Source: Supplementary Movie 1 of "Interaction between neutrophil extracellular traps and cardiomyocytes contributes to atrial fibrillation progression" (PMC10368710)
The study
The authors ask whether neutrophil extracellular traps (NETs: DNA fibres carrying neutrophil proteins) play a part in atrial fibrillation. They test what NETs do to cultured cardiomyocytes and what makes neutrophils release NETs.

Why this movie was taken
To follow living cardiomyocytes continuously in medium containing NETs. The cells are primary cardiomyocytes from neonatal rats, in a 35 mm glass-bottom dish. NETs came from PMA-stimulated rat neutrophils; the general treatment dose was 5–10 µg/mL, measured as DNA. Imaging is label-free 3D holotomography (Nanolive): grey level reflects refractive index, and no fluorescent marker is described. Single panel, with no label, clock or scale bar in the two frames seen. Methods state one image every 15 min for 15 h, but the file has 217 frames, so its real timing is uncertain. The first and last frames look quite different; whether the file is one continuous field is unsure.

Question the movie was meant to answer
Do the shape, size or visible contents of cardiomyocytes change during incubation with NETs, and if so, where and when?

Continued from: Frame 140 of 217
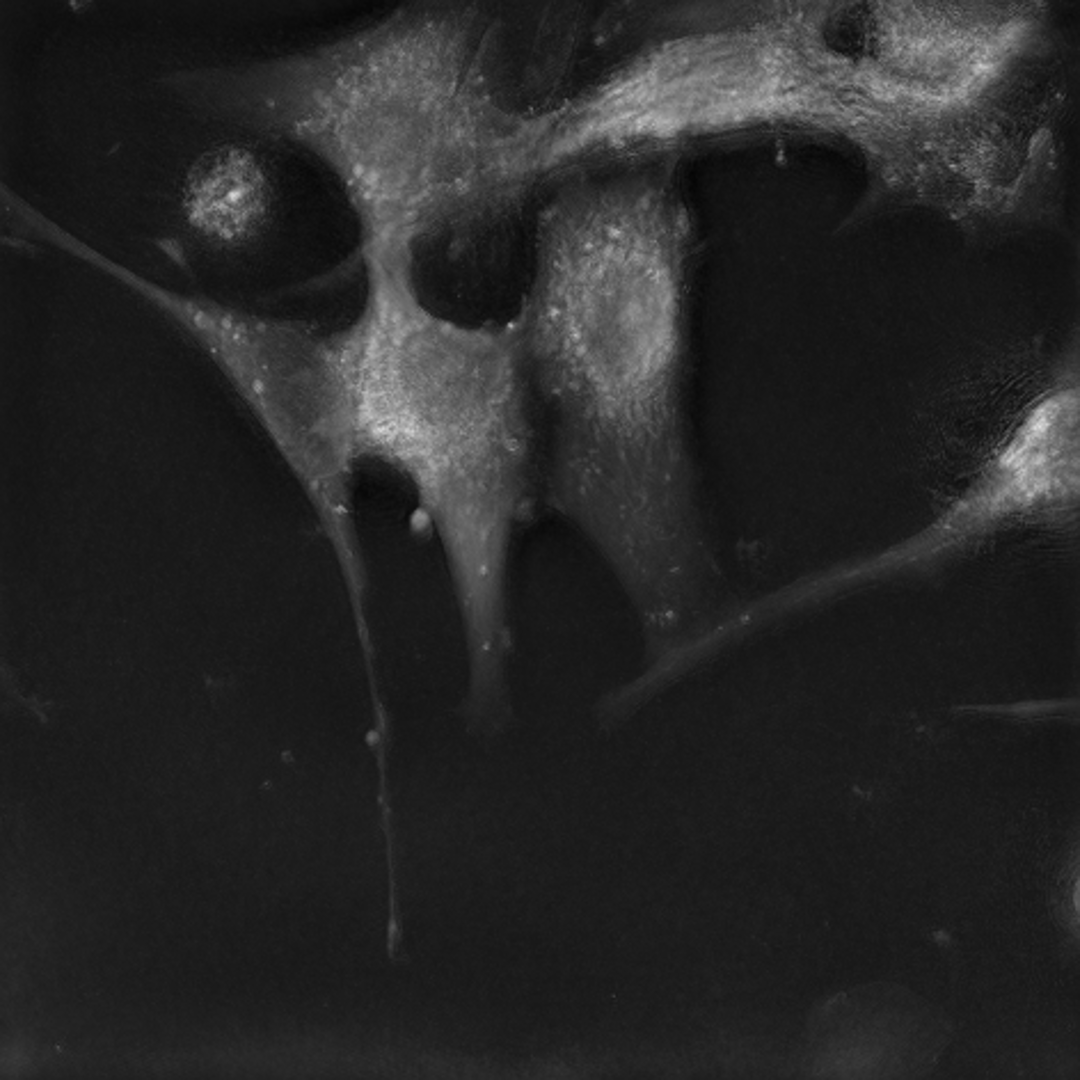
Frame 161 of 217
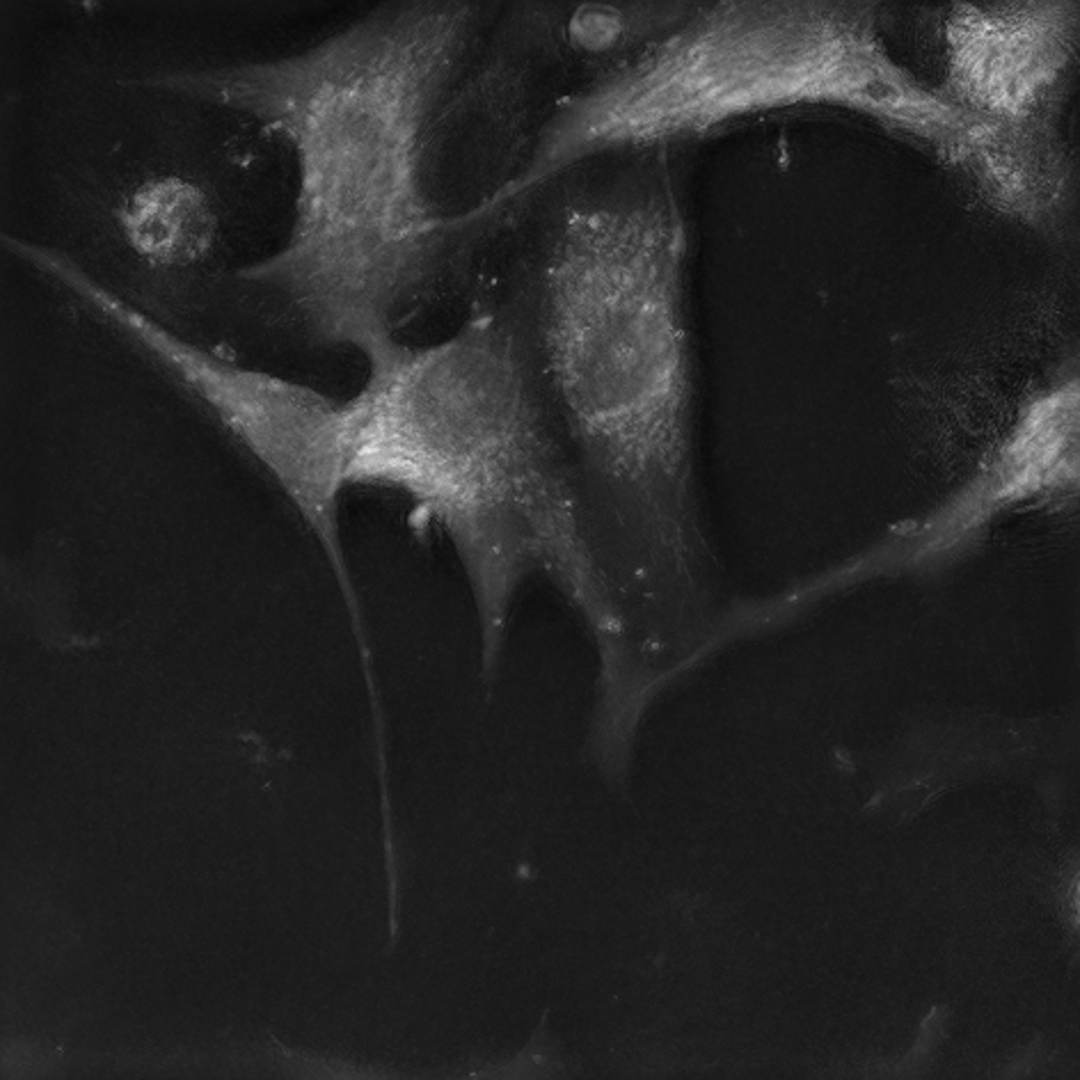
The dense central cell has exchanged a failing anchor on the glass for contact along its neighbour. Its process lengthens until about frames 147–151, then thins, leaves a small remnant at 154 and shortens to a spike by 161, so the anchor I called lasting was not. Meanwhile a granular lobe spreads down the right-hand network cell's flank and by 161 reaches that cell's junction with the stubby process, which grows a broader foot there. Probably tension outgrew the old adhesion while new ones formed beside the neighbour. The fibrous, condensed arc between the dense cell and the thin arm fits actomyosin or myofibrils under load.

The neck to the upper-left cell narrows to a fibrous cord, then gives way between 157 and 161 to a short link beneath a thin lamella, so contact weakens but persists.

The thin arm stays anchored. The coarse round body shifts position, suggesting loose attachment, and a smooth round body appears near the bridge. Network nuclei remain outlined, without visible lysis.

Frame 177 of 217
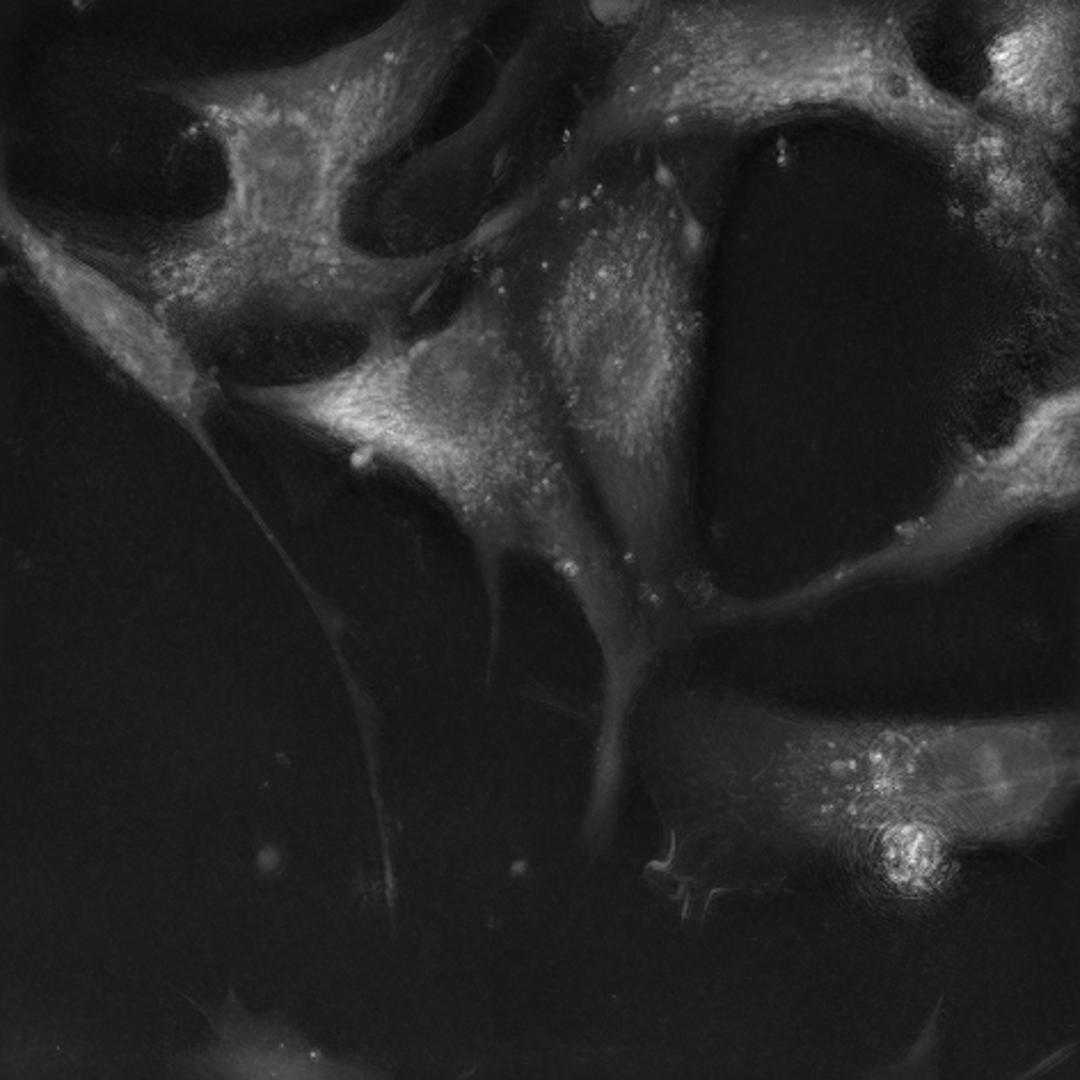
The two joined central cells part, and both keep their form, which strongly supports reading them as two cells. The left cell draws its contents into a nucleated spindle as its junction thins from about 172. Between 176 and 177 it recoils along its left arm, dragging the thin arm into a bend while that arm's tip stays anchored. The dense cell's condensed arc straightens and its free end tapers toward the lost contact, as expected when actomyosin tension outlasts the junction. Broad contact there is gone, though a thin link may still span the gap.

The coarse round body reaches the upper-left cell by 164, then flattens into a granular patch at its edge by 177, possibly a dying cell being engulfed, or simply settling there.

The dense cell's spike thins to a thread, while the shared foot beside the right-hand network cell lengthens into a process. Below it, a granular, nucleated cell advances, narrows at 174 and re-spreads by 177. The bright curved ridges along its advancing front are probably membrane ruffles; fine straight fibres left where the edge drew back at 174–175 may be retraction fibres. A dense round body comes in along its flank at 176–177. No network cell visibly lyses.

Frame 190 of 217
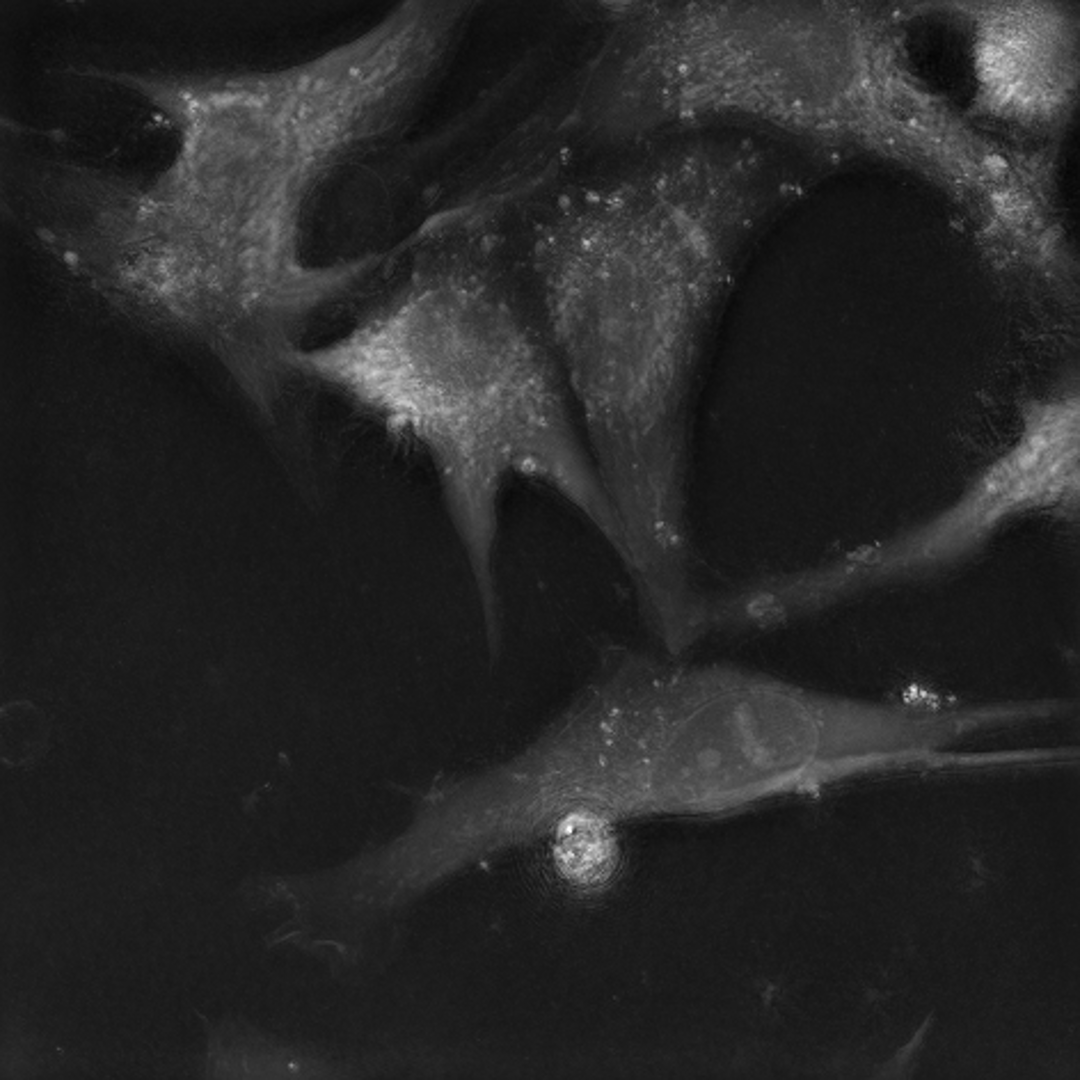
A motile cell crosses below the network, and the shared foot above it gives way. The foot shortens as the cell's broad lamella reaches and surrounds it, and is gone by 183, leaving the joined cells meeting at a blunt point. Contact may have destabilised its adhesions, though tension alone could have. The dense cell's spike then thickens again, probably taking up load.

The motile cell first fans out, then sends a second protrusion downward at 183–186. That one collapses to a thread by 188, and by 190 one front leads a spindle with two trailing tails, as expected when competing protrusions resolve into a single axis. Its nucleus keeps a smooth envelope and distinct nucleoli, and a dense round body travels along its edge, probably attached.

A taut thread still ties the dense cell's free end to the left cell at 178–181, so their separation was not yet complete. Both that tether and the far anchor of the left cell's beaded arm are lost between 181 and 182, and the cell recoils out of the field by 184, as expected when stored tension is freed. The upper-left cell spreads into the vacated space and meets the dense cell's free end, so contact may be re-forming. Still no visible lysis.

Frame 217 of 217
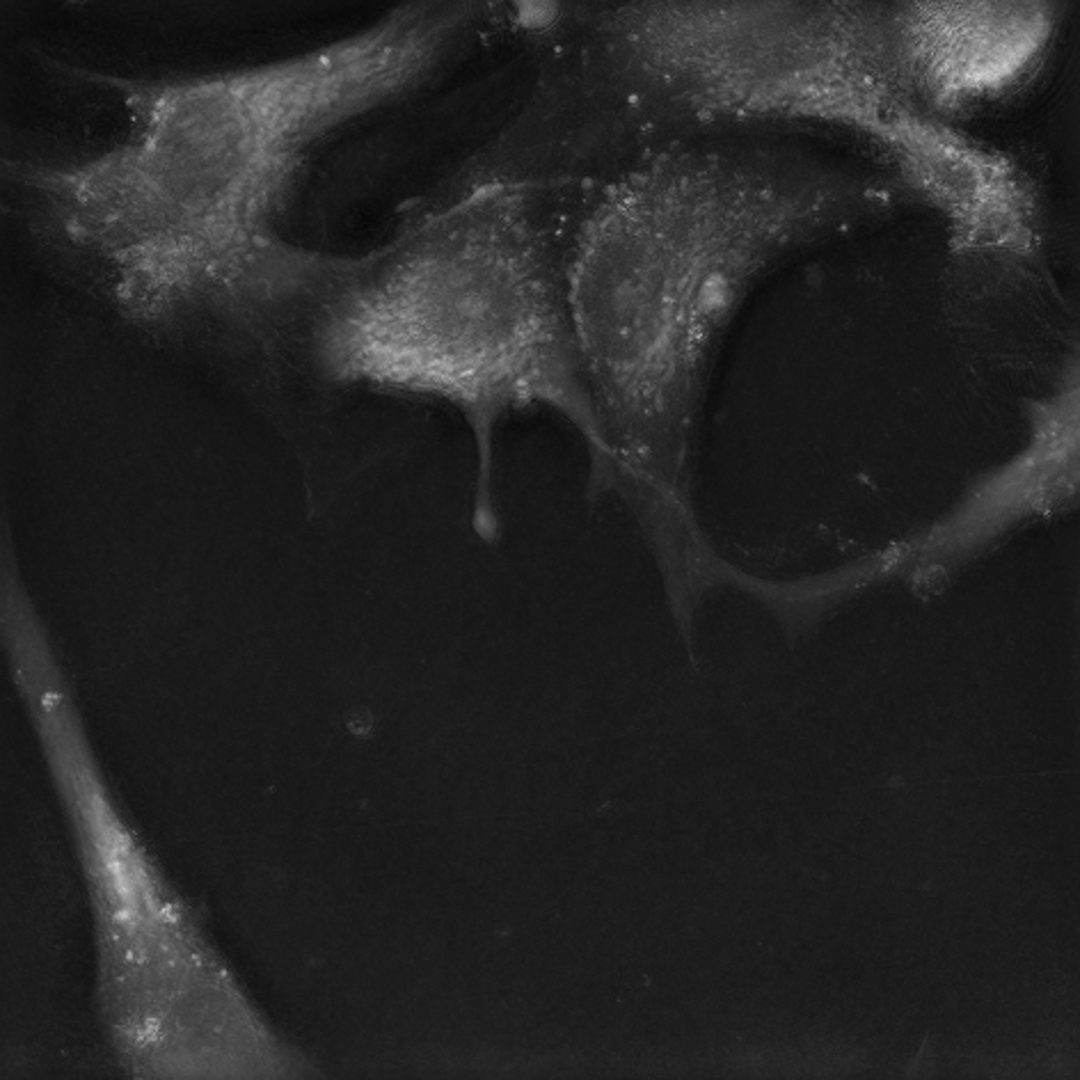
The motile cell resolves its competing protrusions by turning, then gives up its rear anchor. It merges its two tails and sends a broad lobe up to the network at 193–196, where it lies against the dense cell's spike; as it draws away at 197 the spike is a kinked, beaded thread, and by 198 they are apart. It then forks into two ruffled lobes by 203. By 208 its body lies across the old axis, still tethered by one long, thin tail that is lost by 213. Probably actomyosin pulled the body into the new axis until rear adhesion failed. The dense round body rides along through 213.

The dense cell's spike thus drains while the motile cell touches it, which may have pulled on it, though the spike was already under tension. It lets go after 208 and recoils to a bulb. Its cell's contact with the upper-left cell now spans a thin sheet, supporting re-formed contact. The right-hand network cell shortens around an outlined nucleus and shows a compact inclusion or captured debris from 208, while the thinned shared process bows toward the stubby process and grows new spurs. The fibrous bridge's far end draws back by 217, leaving a faint filamentous sheet.

The movie ends with remodelling and retraction, but no visible network lysis; without controls, neither can be attributed to NETs.

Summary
Cardiomyocytes and probable fibroblasts form a network held in shape by actomyosin tension, glass adhesions and cell-cell contacts. When one anchor fails, load shifts, so outlines and contacts change together. Real timing is uncertain (about 4 min per frame if the file spans 15 h), so I give frames.

At frame 1 the central cells are broad, fibrous and joined. Peripheral contacts fail by 14, and a thin upper sheet opens at 33–35 but refills by 45–55. From 58 to 77 the central long arm drains toward its body, while a motile cell repeatedly reverses along the slender cell. By 88 the central "cell" resolves into two with separate processes. The left cell's arm briefly refills by 96, then thins to a thread. A fibrous cell bridges the network top by 131. The central pair parts at 177, a last tether breaks at 181–182, and the left cell leaves by 184. New contacts form, but the dense cell's spike, touched by a motile cell at 193–197, detaches and recoils after 208. At 217 the remaining network cells are granular, with outlined nuclei.

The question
Partly. Cell shape changes clearly: arms thin and retract (58–88, 96–121, 193–217), contacts part (14, 35, 177), and cells also spread and rejoin (55, 131, 190). The projected area of cells in the network's part of the field stays within about 20% with no progressive shrinkage, although cells enter and leave it; individual arms shrink strongly, and volume was not measured. Visible contents change most in the right-hand network cell: compact granules around its nucleus become several times denser, rising from 88 and most abundant at 161–217, while its average refractive-index signal roughly halves from its early peak. The dense cell's granules rise by 190 but are fewer at 217. Flattening and focus can make granules easier to see. Changes are scattered and often reversible, not one wave of injury. The oval cell lost after 57 and the coarse round body from 95 may represent death, but no network cell visibly lyses. Without an untreated control or visible NETs, the movie cannot attribute any change to them.

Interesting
1. Aligned grain gives way to perinuclear granules in the right-hand network cell (compare 14, 109 and 177). This could mean myofibril disassembly, mitochondrial fragmentation or lysosome build-up, or only flattening that unmasks organelles. NETs lower mitochondrial membrane potential in macrophages and dendritic cells [PMC4392041]; that is untested here. Confidence is moderate in the change, low in its cause. Test with α-actinin, mitochondrial and lysosomal dyes, with and without NETs or DNase.

2. Cytoplasmic packets move both ways along thinned processes: one slides outward (68–70), returns inward (71–77) and goes out again (79–82), and a bead moves inward on another arm after 131. Simple contractile drainage would not explain the outward moves, so microtubule transport or tension waves are possible. I am fairly sure of the movement but not the mechanism. Compare blebbistatin, nocodazole and dynein inhibition while tracking labelled organelles.

3. The dense central cell loses its glass anchor while a lobe spreads along its neighbour (147–161), and later makes new contact after its partner separates (177–217). Cells may substitute cell-cell for cell-glass adhesion as tension redistributes. I am confident of the sequence, not of a causal link. Test with traction microscopy, vinculin and N-cadherin reporters, and calcium imaging to learn whether new contacts couple electrically.

